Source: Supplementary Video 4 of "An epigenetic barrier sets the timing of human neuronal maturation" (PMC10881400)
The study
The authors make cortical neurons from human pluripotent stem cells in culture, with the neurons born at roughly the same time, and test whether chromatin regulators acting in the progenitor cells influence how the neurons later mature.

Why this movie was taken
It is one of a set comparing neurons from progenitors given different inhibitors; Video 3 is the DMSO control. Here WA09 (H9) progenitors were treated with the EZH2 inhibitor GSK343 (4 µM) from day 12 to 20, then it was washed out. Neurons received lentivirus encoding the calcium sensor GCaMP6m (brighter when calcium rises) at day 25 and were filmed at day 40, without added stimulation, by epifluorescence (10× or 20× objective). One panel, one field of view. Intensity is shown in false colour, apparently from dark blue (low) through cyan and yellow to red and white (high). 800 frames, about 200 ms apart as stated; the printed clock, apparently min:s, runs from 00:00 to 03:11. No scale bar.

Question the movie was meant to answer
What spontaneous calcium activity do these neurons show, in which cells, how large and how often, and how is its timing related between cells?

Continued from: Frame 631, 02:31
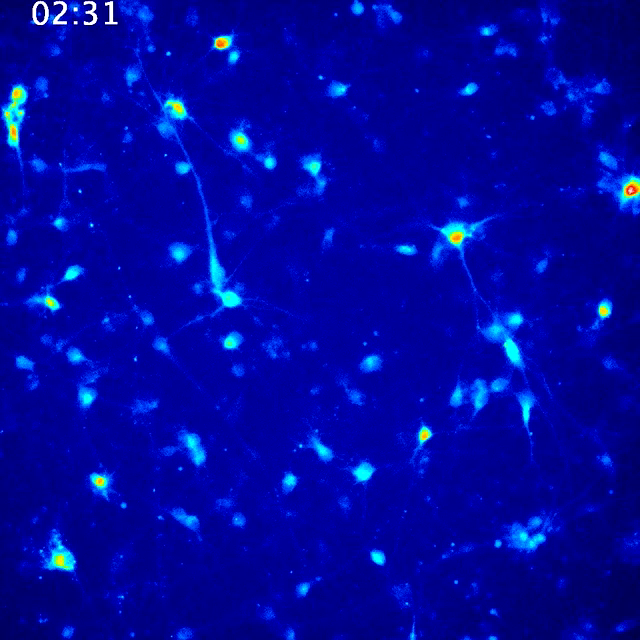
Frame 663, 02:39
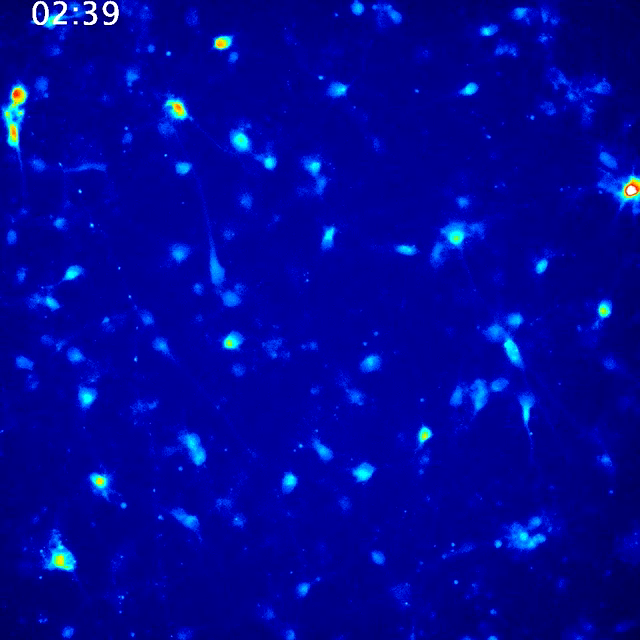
The network completes its burst and then stays quiet for about seven seconds. GCaMP6m saturates in the multipolar soma at 02:32, and the upper cluster soma and the teardrop's neighbour also rise steeply, confirming that 02:31 was the rising phase. The far-end soma climbs further too, so it was recruited after all.

Recovery again runs from thin to thick compartments. The multipolar dendrites are mostly dim by 02:33, while its soma falls fast and then levels off near 02:36. The teardrop's process, thicker than those dendrites, stays visibly raised to about 02:35, probably because it clears calcium more slowly or the cell fires longer.

Local firing resumes while the core rests: the far-end soma rises again from about 02:37, two small somata flanking the multipolar cell brighten by 02:39, and so does the soma below the neighbour. The right-edge cell repeatedly saturates. This could be run-up, but similar firing has failed to ignite bursts before.

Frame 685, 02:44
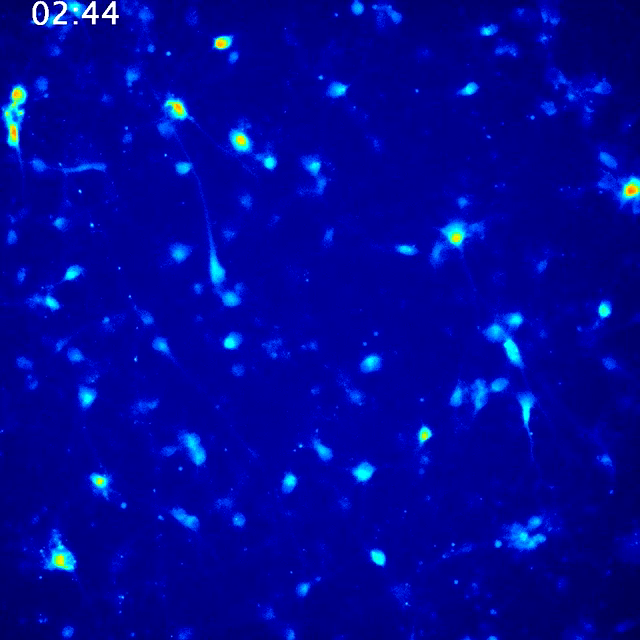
The network bursts again at 02:40, about nine seconds after the last, this time recruiting the full core. In under a second GCaMP6m goes from near rest to near saturation in the multipolar soma and fills its branching dendrites, while the upper cluster soma, the teardrop cell and its neighbour rise too. The neighbour largely recovers by 02:43, whereas the teardrop process and multipolar soma decline until about 02:44, again probably reflecting firing duration and clearance.

The two small somata flanking the multipolar cell were already raised at 02:39 and part ways: the one on its right declines steadily through the burst, while the one on its left dips and recovers slightly before falling. They may have helped ignite it, or fired by chance, but neither shows strong recruitment. The left-edge pair does the opposite, rising about half a second behind the multipolar cell and peaking around 02:41, which suggests delayed or indirect input, though so short a lag could also be slower sensor filling. The far-end soma, already raised, climbs only modestly. The second small soma, the one beside the inner part of its second neurite, jumps with the burst, and this soma and one near the lower edge remain raised at 02:44 while the core settles, so recovery is cell-specific.

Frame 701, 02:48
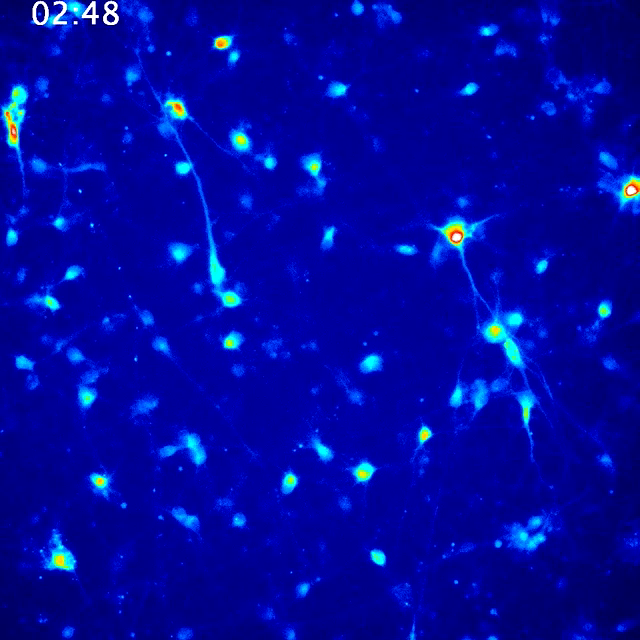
The network bursts again at 02:47 to 02:48, about seven seconds after the last, and this time its build-up is visible. At 02:47 GCaMP6m already fills the teardrop cell's long process, and the neighbour and multipolar neuron are rising, but the upper cluster soma is still near rest. By 02:48 that soma has jumped, the multipolar soma has saturated, and the elongated cluster cell, the tapered neuron below and fine neurites between them have brightened. A stagger within about a second fits a few cells recruiting others through synapses, although sensor lag and weaker responses could also make a cell appear late. The cluster soma fired without the multipolar cell in the partial burst at 02:24, so recruitment order is not fixed.

Beforehand, the far-end soma stays raised, with its second neurite faintly filled at 02:45 to 02:46, and a small soma above the cluster brightens at 02:46. Both are possible contributors to ignition. The left-edge pair divides: its lower cell rises within half a second of the multipolar soma, whereas its upper cell is only starting at 02:48, again consistent with delayed input to that cell.

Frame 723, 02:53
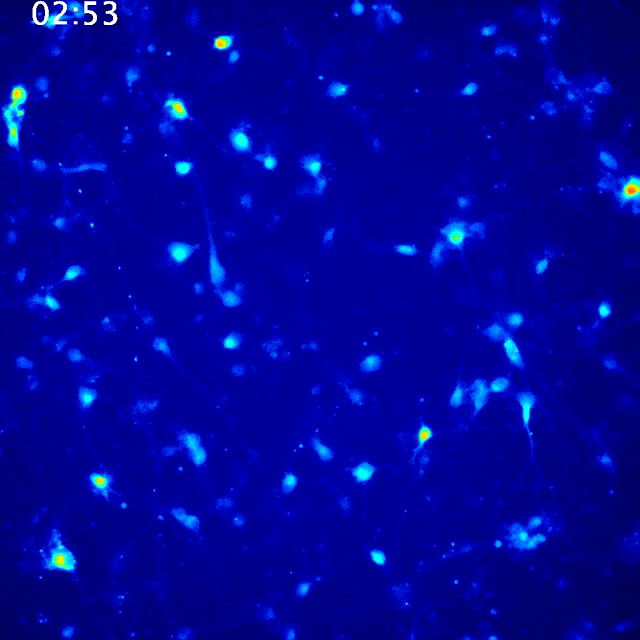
The network recovers from the burst and does not fire again by 02:53, consistent with depressed synapses or an after-hyperpolarization holding the core down. GCaMP6m falls sharply in the multipolar soma by 02:50, then levels off; the upper cluster soma and the teardrop's neighbour are largely down by then too. The teardrop process fades with the multipolar soma rather than with the quicker dendrites, and the far-end soma stays raised.

The left-edge pair splits. Its lower cell falls from the burst peak while the upper cell rises late, by 02:49, sags, and climbs to a second peak near 02:51 to 02:52, when the core is already quiet. The first rise, about a second behind the burst, fits delayed input; the second comes too late for direct recruitment by the burst and is probably separate firing. The right-edge cell dips, then rises again around 02:51, also without igniting the core.

At 02:53 a small soma below and to the side of the cluster brightens again, filling its lower neurite, and another soma in the lower cluster rises with it. This shared timing suggests local input, though coincidence remains possible.

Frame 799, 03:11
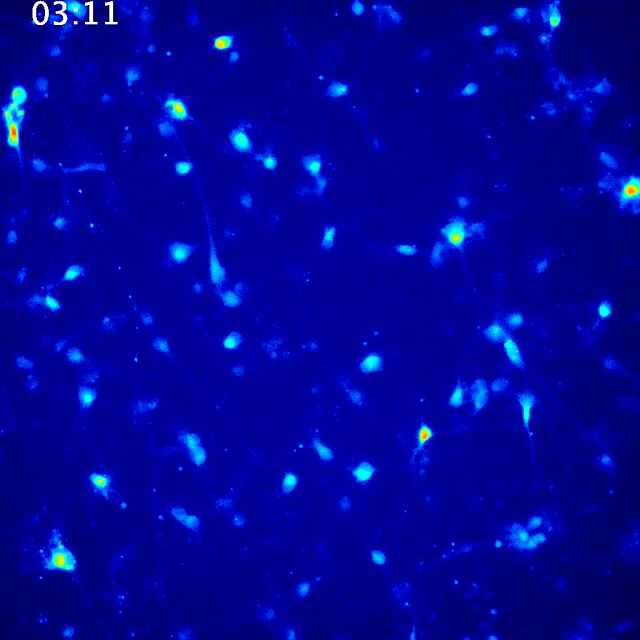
The network bursts twice more, at 02:55 and 03:08, about 13 seconds apart, with a quiet core from about 02:59 to 03:07. At 02:55 the left-edge pair rises about half a second before the multipolar soma, the upper cluster soma comes late, and the neighbour responds modestly. At 03:08 the order reverses: GCaMP6m creeps up in the upper cluster soma from 03:06 and nearly peaks by 03:08, while the multipolar soma and the teardrop's neighbour are still climbing. The circuit therefore has no fixed leader. Dendrites mostly empty within about a second, and the multipolar soma has lost most of its signal by 03:11.

The lower left-edge cell fires at 03:07, before the burst, then rises further with it, which weakens my delayed-input reading for this cell and suggests both its own firing and network drive. A soma beside the cluster rises at 03:05 and stays raised through the burst, while one near the upper edge fires at 03:10 to 03:11 as the core settles.

Overall, these day-40 neurons combine irregular, partly shared bursts, probably synaptic, with independent firing. Whether EZH2 inhibition advanced this needs comparison with DMSO controls across many fields.

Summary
Spontaneously active neurons form a partly coupled network, in which brief shared bursts ride on each cell's own firing. Spikes probably open calcium channels, so GCaMP6m rises within about a second. Fine dendrites then mostly empty within one to two seconds and somata over about two to five. There are 21 full core bursts, at about 00:02, 00:10, 00:21, 00:28, 00:36, 00:45, 00:53, 01:04, 01:12, 01:21, 01:32, 01:40, 01:47, 02:01, 02:08, 02:15, 02:31, 02:40, 02:48, 02:55 and 03:08. The multipolar neuron, the cluster below it, the teardrop cell and its neighbour usually joined, at separate sites and with no wave crossing between them. Recurrent synapses are the likeliest cause: in other human stem-cell-derived cortical cultures, blocking AMPA and NMDA receptors abolishes synchronous calcium transients but spares asynchronous ones (PMC4582178). No blocker tested it here. Gaps averaged about nine seconds and ran from about 7 to 16, so recovery probably sets a minimum and chance ignition the rest. At 02:24, within the longest gap, only part of the core fired. Between bursts, the right-edge, left-edge and far-end cells kept firing. Overall signal falls after 00:00, probably through bleaching.

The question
The movie answers much of this. Activity is clear: the core cells rise together at 01:12 and 02:31 and rest at 02:00 and 03:05, while other cells fire without them at 01:27 and 01:58. Of about 106 cell-sized spots, roughly half brighten clearly with the bursts and a quarter strongly, although out-of-focus glow may add to weak responses. Most gaps are seven to eleven seconds, with three longer ones of about 13, 14 and 16. Recruitment is mostly staggered within about half a second, with no fixed leader. Size is poorly answered: the multipolar soma goes from low to saturated, but the scale clips and sensor level varies. In the one DMSO control field, activity is less synchronous: the largest shared rise involves about 16% of spots, against 24 to 42% in these bursts. One field each, with different cells and density, cannot show that GSK343 caused this, and neither movie proves synaptic coupling.

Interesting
1. The right-edge neuron seems to switch firing modes. Its transients come every two to four seconds for most of the movie, but six to ten seconds apart at about 00:35–01:00 and 01:33–01:58. Some sparse ones, at about 00:45, 01:41 and 01:47, coincide with bursts, but others do not, and so few could match by chance. Intrinsic pacemaking may alternate with network drive. I am fairly sure of the switch, not its cause. Patch recording with glutamate and GABA receptor blockers would test it.

2. The burst at 02:24 recruited the upper cluster soma and teardrop cell but hardly the multipolar neuron, and the order differed between 02:48, 02:55 and 03:08. The circuit may have several ignition sites. I am moderately sure; faster imaging and single-cell optogenetic stimulation would test this.

3. Neurons of similar age participate very unequally, and one cell's participation can change: a small soma near the far-end cell's second neurite was silent for 90 seconds, then fired repeatedly. Maturation, EZH2 inhibition or sensor level may differ, or some cells may be unhealthy or not neurons. I am sure of the difference, not its cause. Depolarizing with potassium, then staining the same cells for H3K27me3, synaptic and identity markers, would separate these.

